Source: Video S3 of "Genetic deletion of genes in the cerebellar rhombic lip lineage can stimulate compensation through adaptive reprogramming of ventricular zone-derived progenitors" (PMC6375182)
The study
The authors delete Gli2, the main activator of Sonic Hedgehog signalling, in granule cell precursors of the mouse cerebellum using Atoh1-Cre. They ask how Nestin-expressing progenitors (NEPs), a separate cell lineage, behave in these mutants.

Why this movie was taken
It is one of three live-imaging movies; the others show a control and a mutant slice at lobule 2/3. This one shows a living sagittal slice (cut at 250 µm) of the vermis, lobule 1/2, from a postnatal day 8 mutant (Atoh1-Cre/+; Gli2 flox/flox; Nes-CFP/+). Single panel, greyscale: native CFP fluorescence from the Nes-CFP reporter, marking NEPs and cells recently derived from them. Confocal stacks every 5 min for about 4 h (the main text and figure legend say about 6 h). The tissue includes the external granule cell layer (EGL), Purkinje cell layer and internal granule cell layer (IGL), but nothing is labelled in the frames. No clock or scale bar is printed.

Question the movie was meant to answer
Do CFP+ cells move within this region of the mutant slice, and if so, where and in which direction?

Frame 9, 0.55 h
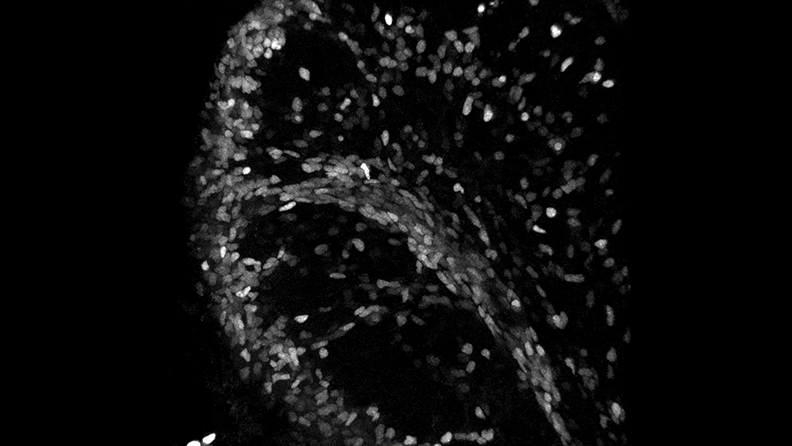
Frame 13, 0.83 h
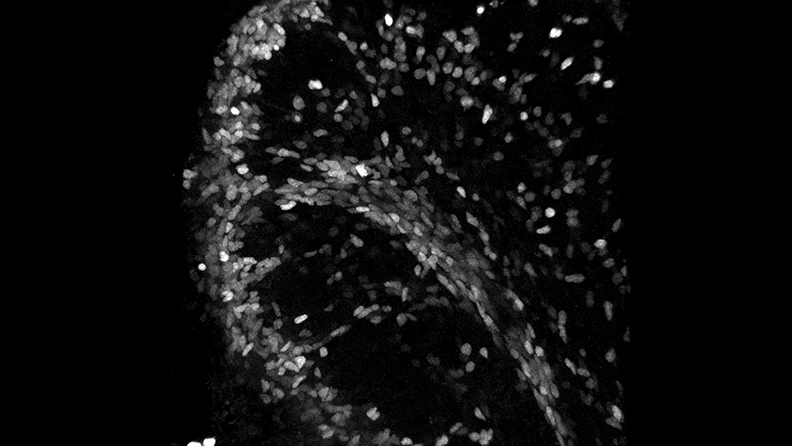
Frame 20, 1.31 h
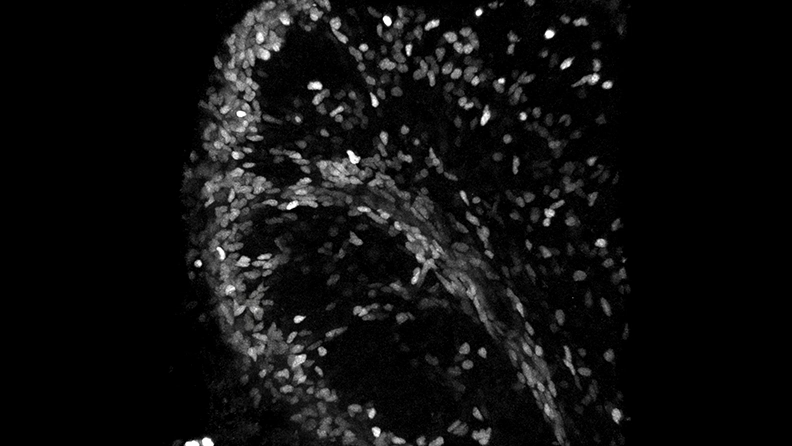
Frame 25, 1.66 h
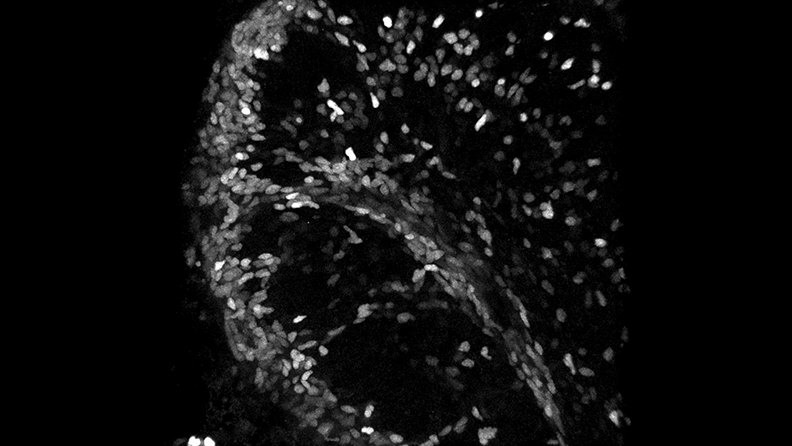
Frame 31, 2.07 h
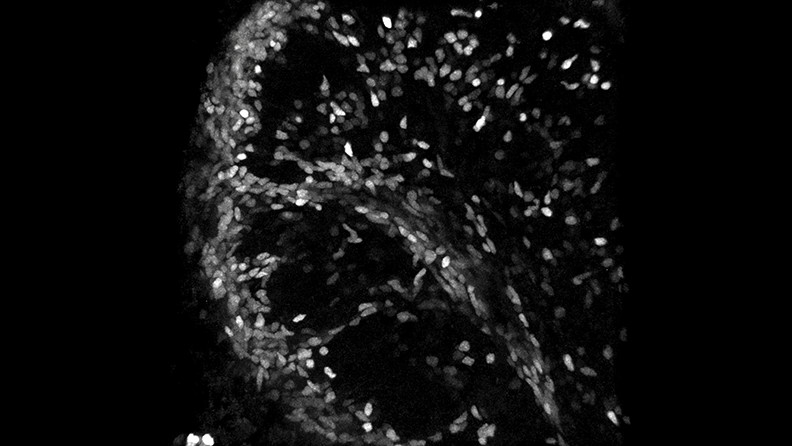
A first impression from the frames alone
Two-way movement in one stream, probably including a reversal by a single cell. Seen, as tracked in the notes: a CFP+ cell slides outward until about 1.4 h and pauses, then probably the same cell moves a longer distance inward by 4.0 h while neighbours hold still. Simple recruitment from deep tissue predicts an outward bias. Inference: the stream may be a bidirectional guide on which cells lack a strong directional cue, or inward traffic may be normal interneuron or glial precursor movement unrelated to the EGL defect.

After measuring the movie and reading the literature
One stream cell turns back short of the EGL
In one slice of a mutant mouse cerebellum, one labelled cell appears to travel along a cell stream towards the outer layer, pause before reaching it, and go back inward past its starting point; the paper's figure draws what is probably this same cell as one simple inward arrow.

What could not be tested comes first. Only a 2D projection exists, so identity in depth cannot be checked, and neither other movie has a comparable stream. The claim is therefore about one cell in one movie.

In these Gli2-mutant slices a cord of Nes-CFP cells links the outer germinal layer (EGL) to the deep cortex, and the authors conclude that most tracked cells in it move away from the EGL. The first reader saw one cell go outward, pause and return. That path is there. The cell moves outward 48 px (about 47 µm) by frame 23, rests until about frame 27, then moves inward 37 px by frame 40 and 90 px by frame 59. Kymographs show the same V. Drift is below 2 px and a bright neighbour stays within 8 px, though another neighbour did move inward.

Several measurements went against single-cell identity. Assignment rejected three links and was weak at two more. Template trackers lost the cell near the turn, minimum-cost paths went elsewhere, and the automatic linker split it. I still favour one cell, because the links from frame 21 to 38 are firm, three bright nuclei match one-to-one across the skipped time point, and Fig 6g gives outside support. Registered to the movie, it has a green inward arrow from (341,191) to (380,206); the cell starts at (338,188) and ends at (380,206). The authors probably followed the same cell and drew its net displacement. The arrow does not confirm the outward excursion.

Two-way traffic is already in the paper: Fig 6g also has a clear red outward arrow above the stream. A reversal by one cell is not described in the passages read.

The wider reading is weak. At the EGL end 6 of 40 automatic tracks moved inward, 1 outward and 33 were still; only 1 of 102 stream tracks was flagged outward-then-inward, and it was not this cell. One reversal does not show a weak cue, and the inward excess agrees with the paper. The cell turned roughly 12-49 px short of the dense EGL, so its visible inward run did not begin there, but it may have left the EGL earlier.

Reversal is known for basket/stellate cells near the EGL and for Plexin-B2 mutant granule neurons. What remains new is one apparent case in this stream, hidden by a net arrow. Cell type and cause are untested. Tracking the original stacks in 3D would settle it.

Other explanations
1. Identity swap at 20->21: about 12%. For: skipped time point, margin 1.9, template trackers failed at or near it. Against: three bright nuclei match one-to-one with moves of about 4, 7 and 2 px; Fig 6g has the same endpoints.
2. Swap with the small nucleus at 38-41: about 12%. For: brightness drops 185 to 124 and assignment prefers other pairings. Against: the two nuclei keep their relative sizes and the backward tracker passes through on A. A swap leaves a 37 px return, so the reversal stands.
3. Focus or depth change along a sloping stream: about 5%. For: the stack dims late. Against: the nucleus translates, mostly by less than its own length per frame, past a fixed one.
4. Drift or stretch: under 2%.
5. Ordinary interneuron or glial-precursor wandering unrelated to the EGL defect: about 35%. This concerns cause only; CFP does not give cell type.

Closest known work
Nearest: PMC5483635 (passages opened), a review stating that basket/stellate cells near the EGL show occasional reversal of direction and a standby phase. Same: pause and reversal of a migrating cerebellar cell near the EGL. Differs: tangential, at the top of the molecular layer, no mutant stream. What is left as new: one apparent reversal inside a Gli2-mutant NEP stream, and that its net arrow hides it.
PMC6375182 (source, opened): same stream and net inward traffic with an outward arrow; no reversal in the passages read.
PMC8211449 (passages opened): Plxnb2-mutant granule neurons sometimes reverse in EGL explants while controls go straight. Differs: gene, preparation, lineage.
PMC2766073 (passages opened): zebrafish granule cells lacking Cadherin-2 change direction often. Differs: species and gene.
PMC4324876 (passage opened): directed versus exploratory neuroblasts in the rostral migratory stream. Differs: brain region.

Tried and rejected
Minimum-cost path: drawn to stationary nuclei because movement is penalised. Template tracking: failed near the turn in both directions. Automatic linking: split A; its reversal counts are unvalidated, and one flagged reversal, (317,202)->(337,195)->(320,198), probably mixes nuclei near the small bright spot. Mutant-versus-control enrichment was not tested: one cell, no stream in the control, many repeated frames. Six searches showed no title or opening on reversal in NEP streams; not an exhaustive search.

